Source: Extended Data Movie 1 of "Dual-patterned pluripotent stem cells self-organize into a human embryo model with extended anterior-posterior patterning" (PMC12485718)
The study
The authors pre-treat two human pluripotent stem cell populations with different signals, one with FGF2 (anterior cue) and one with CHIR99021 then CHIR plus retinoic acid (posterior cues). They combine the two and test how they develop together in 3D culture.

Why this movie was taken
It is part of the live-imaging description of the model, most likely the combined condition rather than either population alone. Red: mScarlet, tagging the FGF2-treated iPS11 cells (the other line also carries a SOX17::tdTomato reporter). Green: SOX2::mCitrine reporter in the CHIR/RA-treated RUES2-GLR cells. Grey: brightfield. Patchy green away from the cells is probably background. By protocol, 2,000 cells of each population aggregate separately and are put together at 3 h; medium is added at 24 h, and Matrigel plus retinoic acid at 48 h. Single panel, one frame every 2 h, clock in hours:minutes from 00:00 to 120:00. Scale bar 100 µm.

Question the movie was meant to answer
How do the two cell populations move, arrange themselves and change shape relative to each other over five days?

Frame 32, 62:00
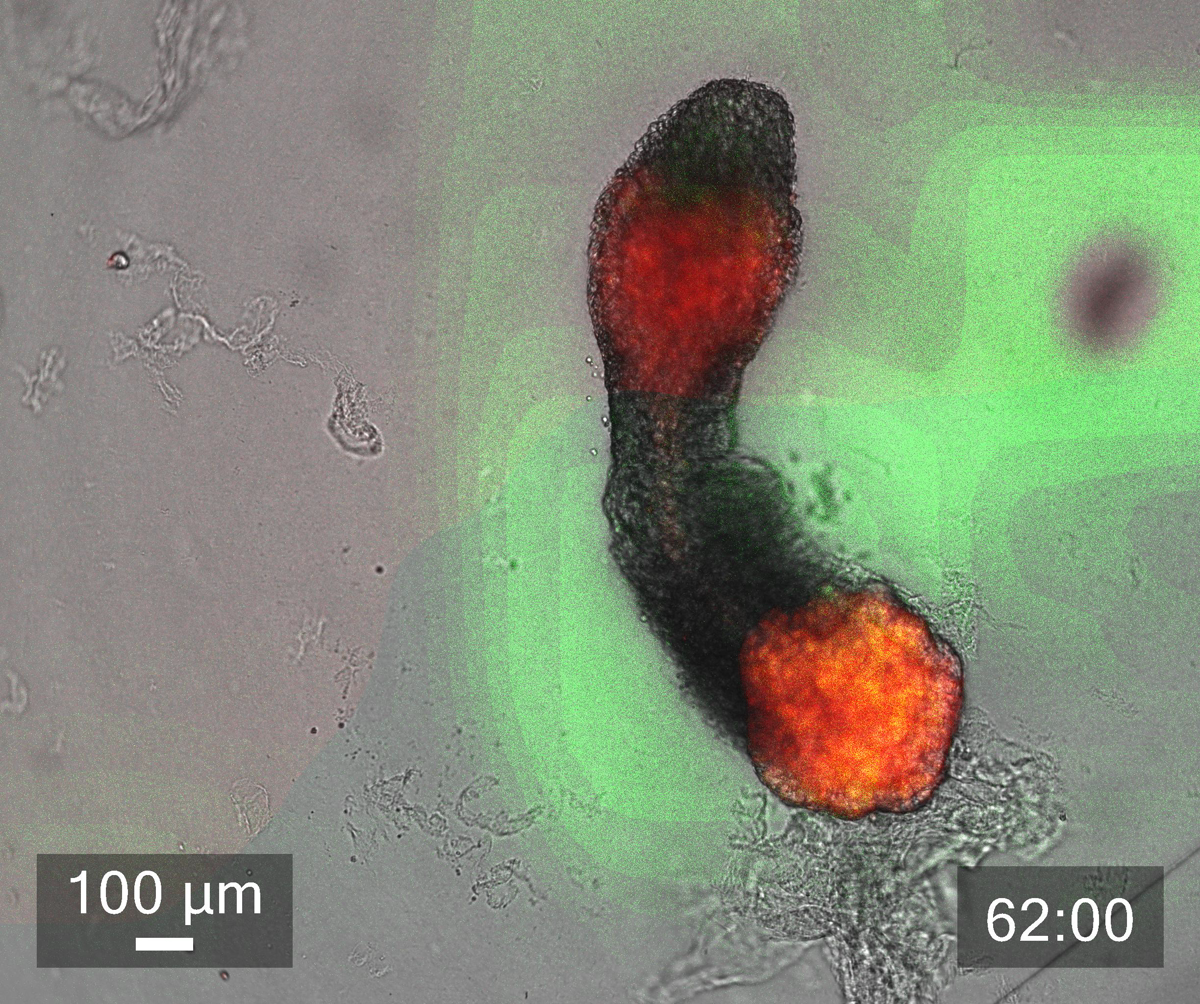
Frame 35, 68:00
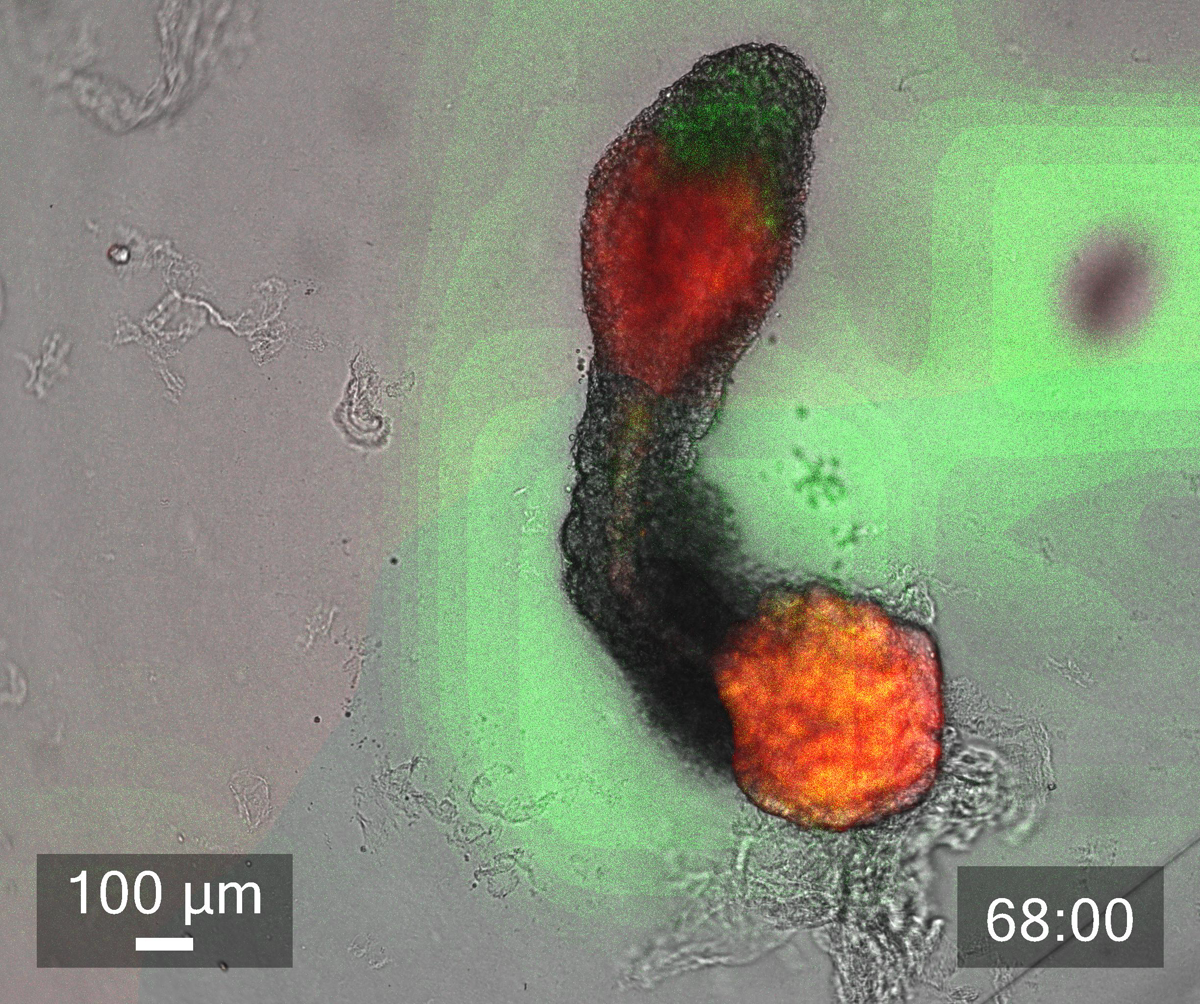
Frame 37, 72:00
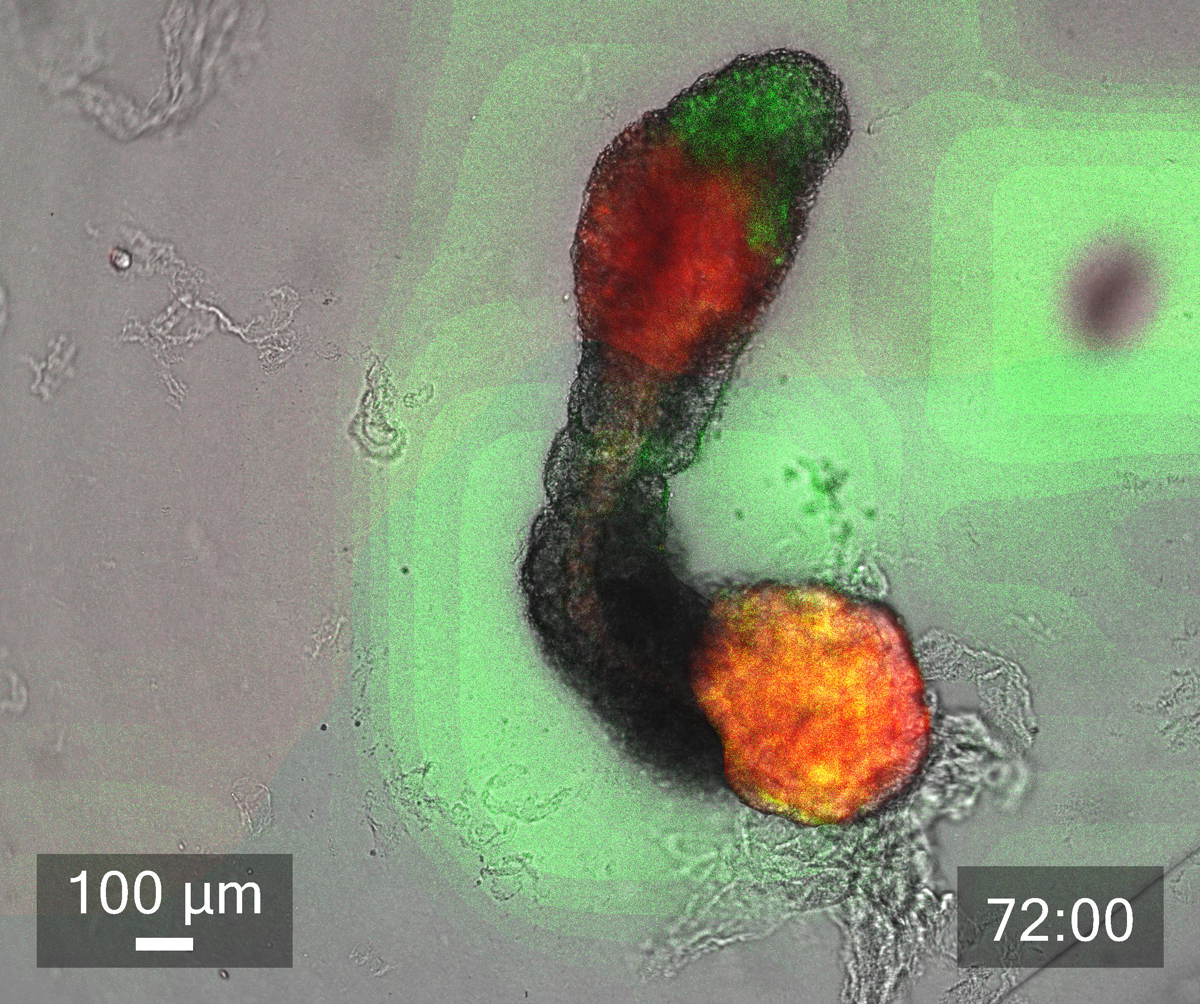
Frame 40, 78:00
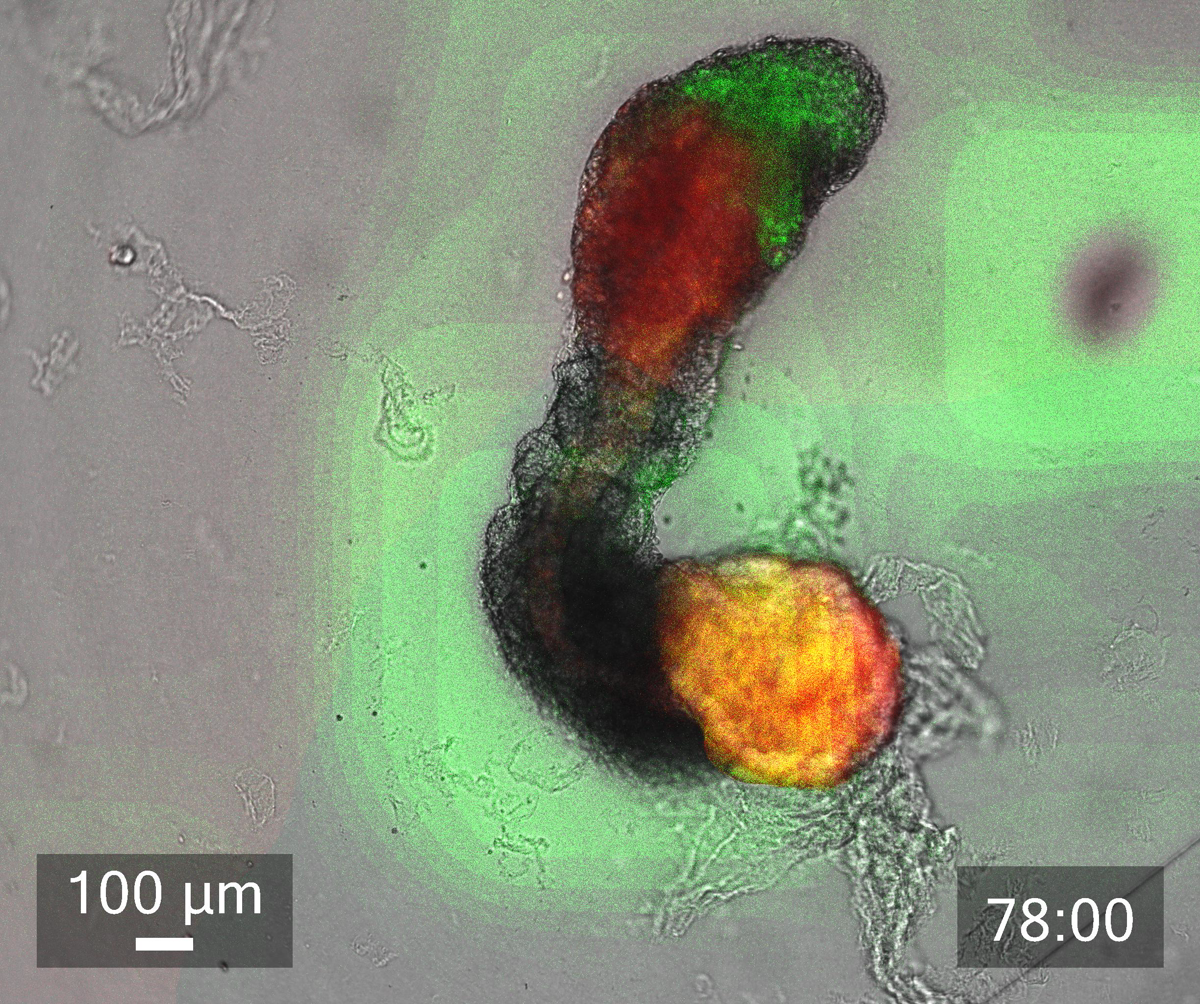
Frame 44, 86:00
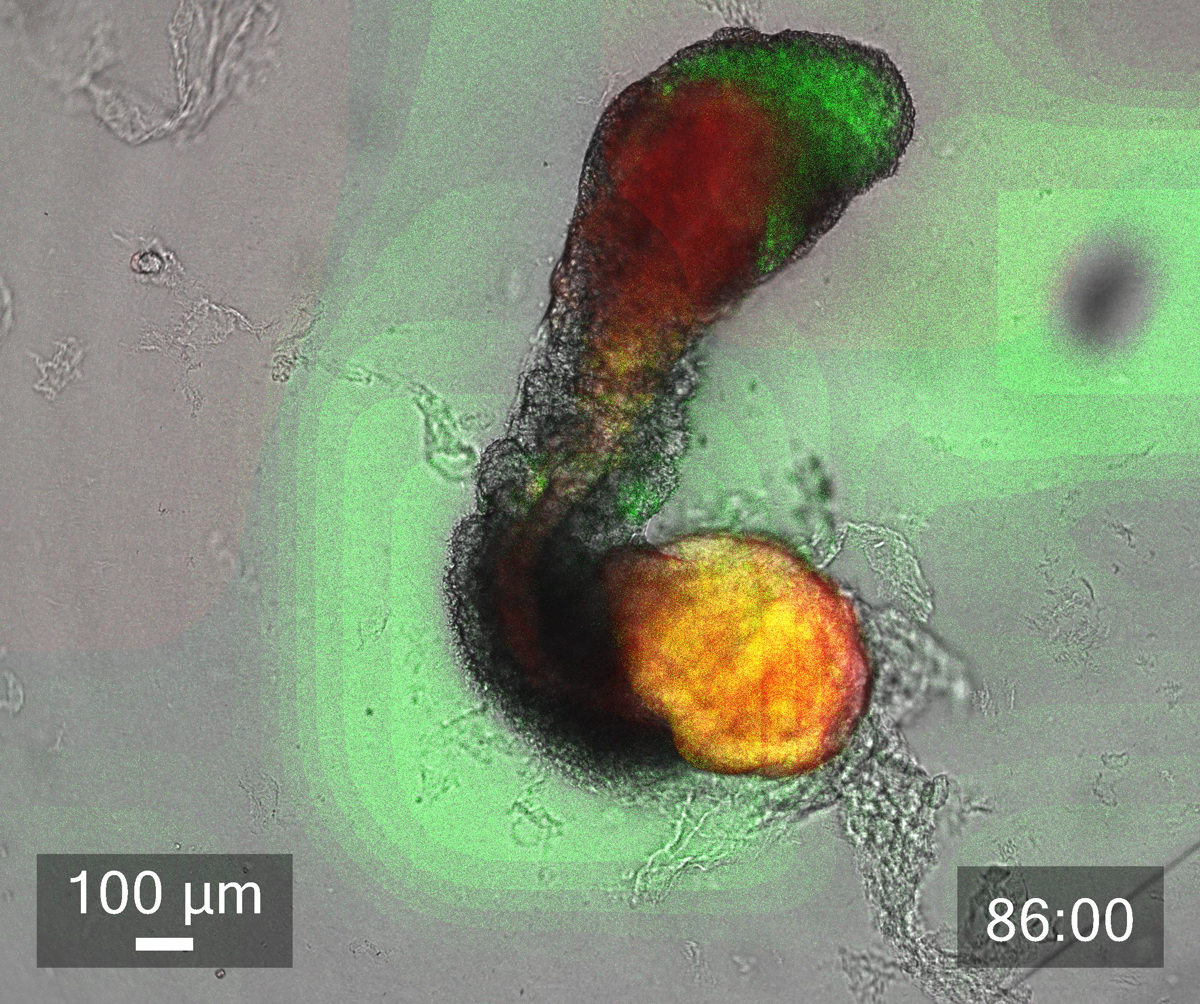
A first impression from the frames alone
The FGF2 strand persists as a cord with visible edges and may be an axial tube of one origin flanked by tissue of the other. Seen: from 60:00 to 98:00 the strand can be followed in many frames as a cord between unlabelled RUES2 flanks. It has faint parallel edges near the notch at 82:00-88:00 and curves round the bend. Inference: it may be an epithelial neural-tube-like or rod-like midline supplied by FGF2-treated cells, with paraxial-like RUES2 tissue beside it. This would be a composite trunk and not simply a head joined to a trunk. No lumen is resolved, and display boundaries cut the red signal.

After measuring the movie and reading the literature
Anterior-treated cells form the trunk's central neural cord
In one specimen a thin cord of cells from the head-end population can be followed between unlabelled tissue from the tail-end population; the source paper already reports such cords as a neural tube with somites on either side.

The reader saw a red cord between dark flanks and asked whether it is a neural tube of one origin beside mesoderm of the other. I start with what failed. Thresholding does not join head and tail in 14 of 26 frames, even at 4 grey levels, so the movie does not prove an unbroken cord. My search for paired walls is void: a simulated solid rod and a simulated tube gave overlapping rates. Nothing in this movie shows or excludes a lumen, and staining cannot be run here.

What is seen, in one specimen, is a red midline strand that follows the bend between unlabelled flanks. Along a guided path it is brighter than both flanks in 374 of 391 windows from 60 to 94 h, but in every window of only 4 of 18 frames; weak places lie mostly by the head in the most opaque tissue. It is about 26-29 um wide at 48-54 h and 54-56 um at 82-86 h, while its bare length grows from about 270 to 740 um. Display boundaries shift the background but do not create the strand.

The two control movies fit: FGF2-treated cells alone stay a ball, and CHIR/RA-treated cells alone show no red in 6 of 6 frames. There is no second combined movie.

The source paper answers the question. It describes anterior cells ingressing from 24 h, forming a thin neural-tube structure by 48 h and then an mScarlet-positive midline between bilateral somites. Extended Data Fig. 2a appears to be this specimen, captioned as 'seemingly continuous'. In other specimens a SOX2 tube lies between MEOX1 flanks, with a rostral lumen at 48 h and at 3 of 3 positions in a 60-h specimen; mScarlet marks the midline at 48 h, PAX6 the tube at 120 h, and 12 of 12 controls are closed at 120 h. The authors report no notochord.

One narrowing: by 120 h the posterior neural tube comes from both lines, and differentiating somites come mostly from the FGF2-treated line. The one-origin scheme therefore fits the anterior trunk only.

The nearest other models, RA-gastruloids and human trunk-like structures, share the tube-and-somite layout without a second anterior population. The finding is right as biology but already published. What remains is a width curve from one specimen, cause untested. That this specimen has a tube is inferred from its siblings.

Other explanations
1) Loose stretched cell bridge, likelihood 0.05. For: only 26-29 um wide at 48-54 h; thresholding does not join the two masses in 14 of 26 frames and red is weakest by the head; no lumen resolved. Against: it widens while it lengthens, weak stretches mostly coincide with opaque tissue, and stained specimens have a lumen and an epithelial ring. The movie alone does not exclude it. 2) Notochord or other non-neural rod, 0.01: midline is SOX2+/PAX6+ and the authors report no notochord. 3) Red from RUES2 SOX17::tdTomato, under 0.01: P-only movie has no red in 6 of 6 frames. 4) Display artefact, under 0.01 for the strand as such: it is seen in frames with and without the raised background and follows the bend.

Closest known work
PMC12485718 (source, opened): same experiment and same result, with stains and line of origin. PMC11469962 (opened, passages): RUES2 RA-gastruloids with SOX2+/SOX1+ neural tube flanked by PAX3+ somites, apical CDH2 and F-actin; same trunk layout, single population, no mScarlet cord. PMC12717004 (opened, passages): human trunk-like structures with neural tube and somites; same layout, not assembled from two populations in the passages read. Other hits were seen only as titles and openings. Left as new: only the width-against-time curve of one specimen.

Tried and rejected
Threshold joining of head and tail: fails in 14 of 26 frames at 4 levels, so 'continuous' was withdrawn. Two-wall search for a lumen: a simulated tube and a simulated rod give overlapping rates, so the test is void. P-only SOX2 bands as a positive control for tube walls: bands flank an unlabelled core of unknown nature, so not usable. Brightfield walls matching the red contour in the bend: none. Red from RUES2 alone: none. Absolute red intensity: not used because display boundaries shift the baseline. Widths after 98 h: discarded because other red tissue overlaps the path.

